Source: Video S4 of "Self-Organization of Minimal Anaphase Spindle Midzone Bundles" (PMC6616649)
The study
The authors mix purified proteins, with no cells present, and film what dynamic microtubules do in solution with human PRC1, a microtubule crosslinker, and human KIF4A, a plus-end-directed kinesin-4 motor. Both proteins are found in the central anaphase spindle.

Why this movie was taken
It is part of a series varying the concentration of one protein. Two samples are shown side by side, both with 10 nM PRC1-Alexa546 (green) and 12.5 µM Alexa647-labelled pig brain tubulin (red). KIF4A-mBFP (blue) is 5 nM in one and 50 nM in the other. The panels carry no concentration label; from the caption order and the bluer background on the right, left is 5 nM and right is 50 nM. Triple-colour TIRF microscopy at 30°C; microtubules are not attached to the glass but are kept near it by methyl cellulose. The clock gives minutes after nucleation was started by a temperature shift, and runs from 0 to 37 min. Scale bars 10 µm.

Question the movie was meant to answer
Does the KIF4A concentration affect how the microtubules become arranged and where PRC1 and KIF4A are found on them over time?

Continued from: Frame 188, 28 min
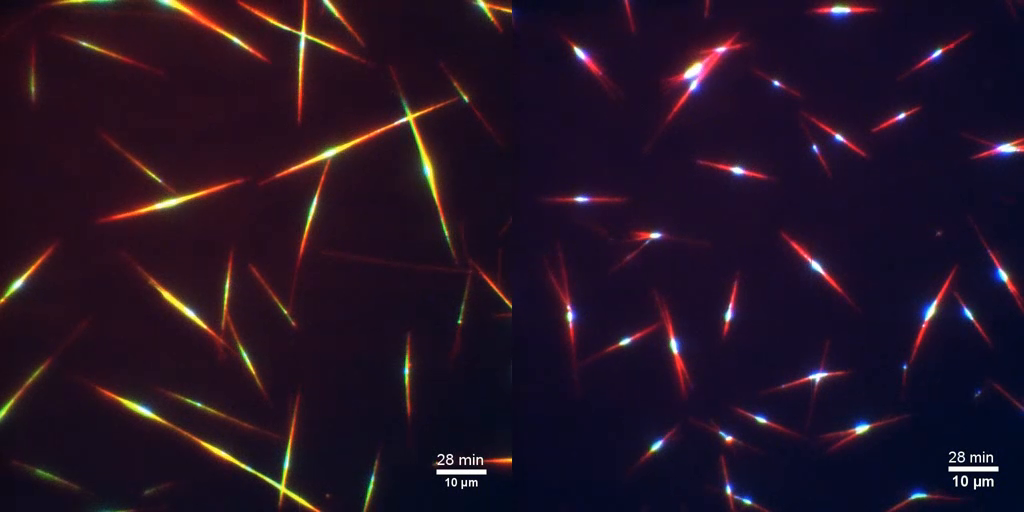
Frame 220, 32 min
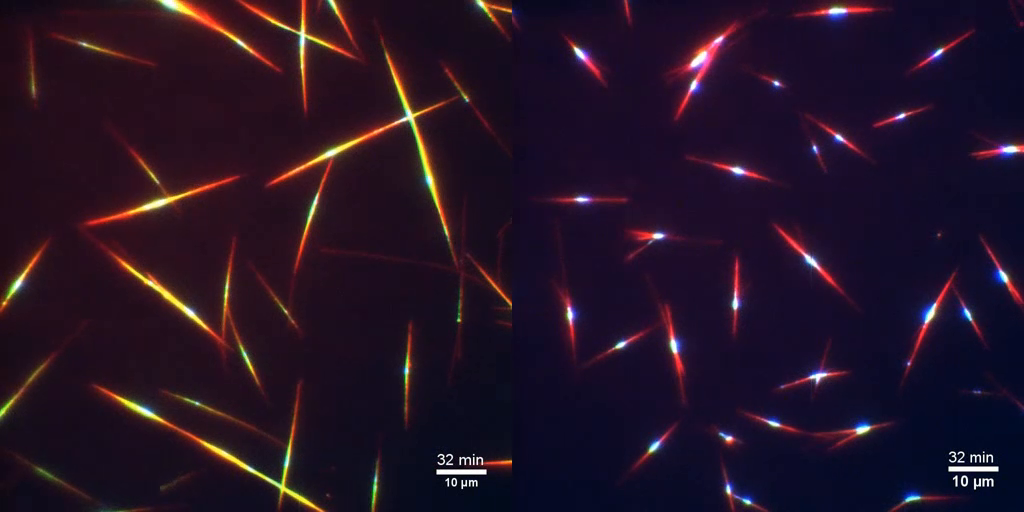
At 5 nM KIF4A, crosslinking still assembles longer chains by episodic capture. One bundle forks at its end until about 32 min, then a PRC1-coated segment suddenly aligns there, lengthening it by about 9 µm. The long crossing bundle regains about 11 µm of PRC1-coated length within a single 9 s frame, between 30 and 31 min, too fast for polymerisation: either a partner joined or a tilted part settled near the glass. Its crossing stays unaligned. Elsewhere the thin arms outside PRC1 cores change little.

At 50 nM, most bundles keep compact PRC1/KIF4A cores and nearly constant lengths, so reorganisation has slowed. The cores that abutted at 28 min have fused: one compact PRC1/KIF4A core now holds both bundles, with two arms still splayed on one side. Gathering can therefore go all the way to a shared overlap, as expected if the joined filaments keep sliding or zippering until their plus ends coincide. It does not always do so: in an older side-by-side cluster, two large cores that were about 3 µm apart now lie about 5–6 µm apart as the arms align, perhaps held by their crosslinks. Two neighbours' arm tips now meet without aligning.

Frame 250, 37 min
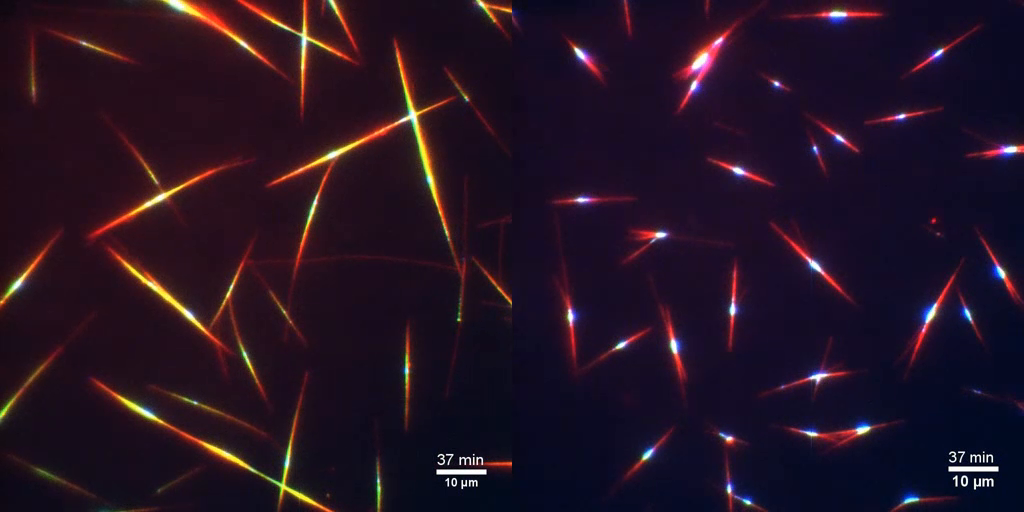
At 50 nM KIF4A, the two bundles whose arm tips had met align and deepen their contact. Between 33 and 34 min their PRC1/KIF4A cores close from about 17 to 11 µm apart, then stall near 10 µm. The approach is as abrupt as in the pair that gathered at 26–28 min, but that pair fused into one core, whereas these cores arrest well apart. PRC1 zippering, KIF4A walking along the arms, or both could drive the approach; growing resistance from crosslinks, or arms of the wrong polarity, may stop it. Another bundle loses about 6 µm, mostly arm, but keeps its core, so arms are also unstable here.

At 5 nM, a small bundle's lower arm catches on a long neighbour, bowing by 35 min, then straightens at a new angle by 36 min, suggesting that crosslinks held it before slipping. A PRC1-free filament lengthens by about 15 µm within a minute, too fast for polymerisation, so a tilted part probably settled near the glass.

The movie ends with PRC1 spread along long, linked bundles that carry narrow KIF4A patches at 5 nM, but with compact overlaps shared by PRC1 and KIF4A and nearly bare arms at 50 nM.

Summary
PRC1 crosslinks microtubules. KIF4A, recruited largely through PRC1, walks to plus ends, where it restrains growth and can slide antiparallel filaments. At 0 min, PRC1-coated bundles were about 3–8 µm long at 5 nM KIF4A but only 1–2.5 µm at 50 nM, probably because the motor suppressed early growth.

At 5 nM, PRC1-poor arms emerged by 2–3 min. Bundles then joined episodically into chains exceeding 40 µm by 15 min, and some arms shrank while their PRC1 cores persisted. A companion sample with PRC1 but no KIF4A also forms arms on both sides of a PRC1 core, so arms need no motor.

At 50 nM, short bundles merged until about 5 min. By 6–8 min, compact PRC1/KIF4A cores had separated from tubulin-rich arms. Typical isolated bundles lengthened from about 7.5 µm at 5 min to 14 µm at 15 min and 17 µm at 37 min, while their cores shortened from about 4.6 to 3.4 µm by 15 min and then held. Linked cores still converged at 26–28 and 33–34 min. Core shortening during arm extension is what KIF4A sliding plus ends into the overlap would give, but polarity was never marked and bundles that lengthened steadily could do so with a constant core, so growth and crosslinker redistribution remain possible contributors. Sudden arm gains within one frame reflect capture or settling, not growth.

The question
Yes. At 50 nM KIF4A, initially short, almost fully coated bundles (0 and 3 min) become separate bundles with a compact core shared by PRC1 and KIF4A and nearly bare arms (8 min), an arrangement still present at 23 and 37 min. At 5 nM, PRC1 stays spread along longer, linked bundles, while KIF4A occupies narrow patches inside the PRC1 cores by 8 min and through to 37 min.

The movie answers clearly for these two fields, but only partly for the general dose dependence: it shows two concentrations, one field each, with panels assigned by inference. It does not establish the mechanism, because filament polarity, sliding and plus-end growth cannot be separated.

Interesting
1. Linked cores converge fast, then end differently. At 50 nM, one pair closes from 15 µm and fuses (26–28 min), while another stops about 10 µm apart (34–37 min). At 5 nM, a pair closes from 36 to 22 µm within half a minute, then creeps to 17 µm (21–23 min). Fast approach therefore does not need abundant motor, which points to PRC1 zippering; fusion may need more KIF4A or a favourable polarity. The distances are clear, the cause is not, and each outcome rests on one pair. Polarity-marked microtubules and the same contacts without KIF4A would test this.

2. At 5 nM, KIF4A focuses without PRC1 following. In one isolated bundle that never merged, the KIF4A patch narrowed from 2–3 µm at 1–3 min to about 1.5 µm by 8 min and stayed so, within a PRC1 core of 6–7 µm. Low motor concentration therefore does not abolish focusing of the motor; it fails to compact the crosslinker. Confidence is good for this bundle and moderate in general, since bright PRC1 signal is near saturation. Unsaturated profiles across a KIF4A series would show where PRC1 begins to follow.

3. At 50 nM, an apparently single filament lengthened from about 10 to 16 µm by 8 min, and by another 9 µm by 15 min, without visible PRC1 or KIF4A. PRC1 may confine motor activity to overlaps, sparing single microtubules. Confidence is moderate from one filament, part of which may have settled into view. Comparing plus-end growth on single filaments and in bundles, with and without PRC1 or with KIF4A unable to bind PRC1, would test this.

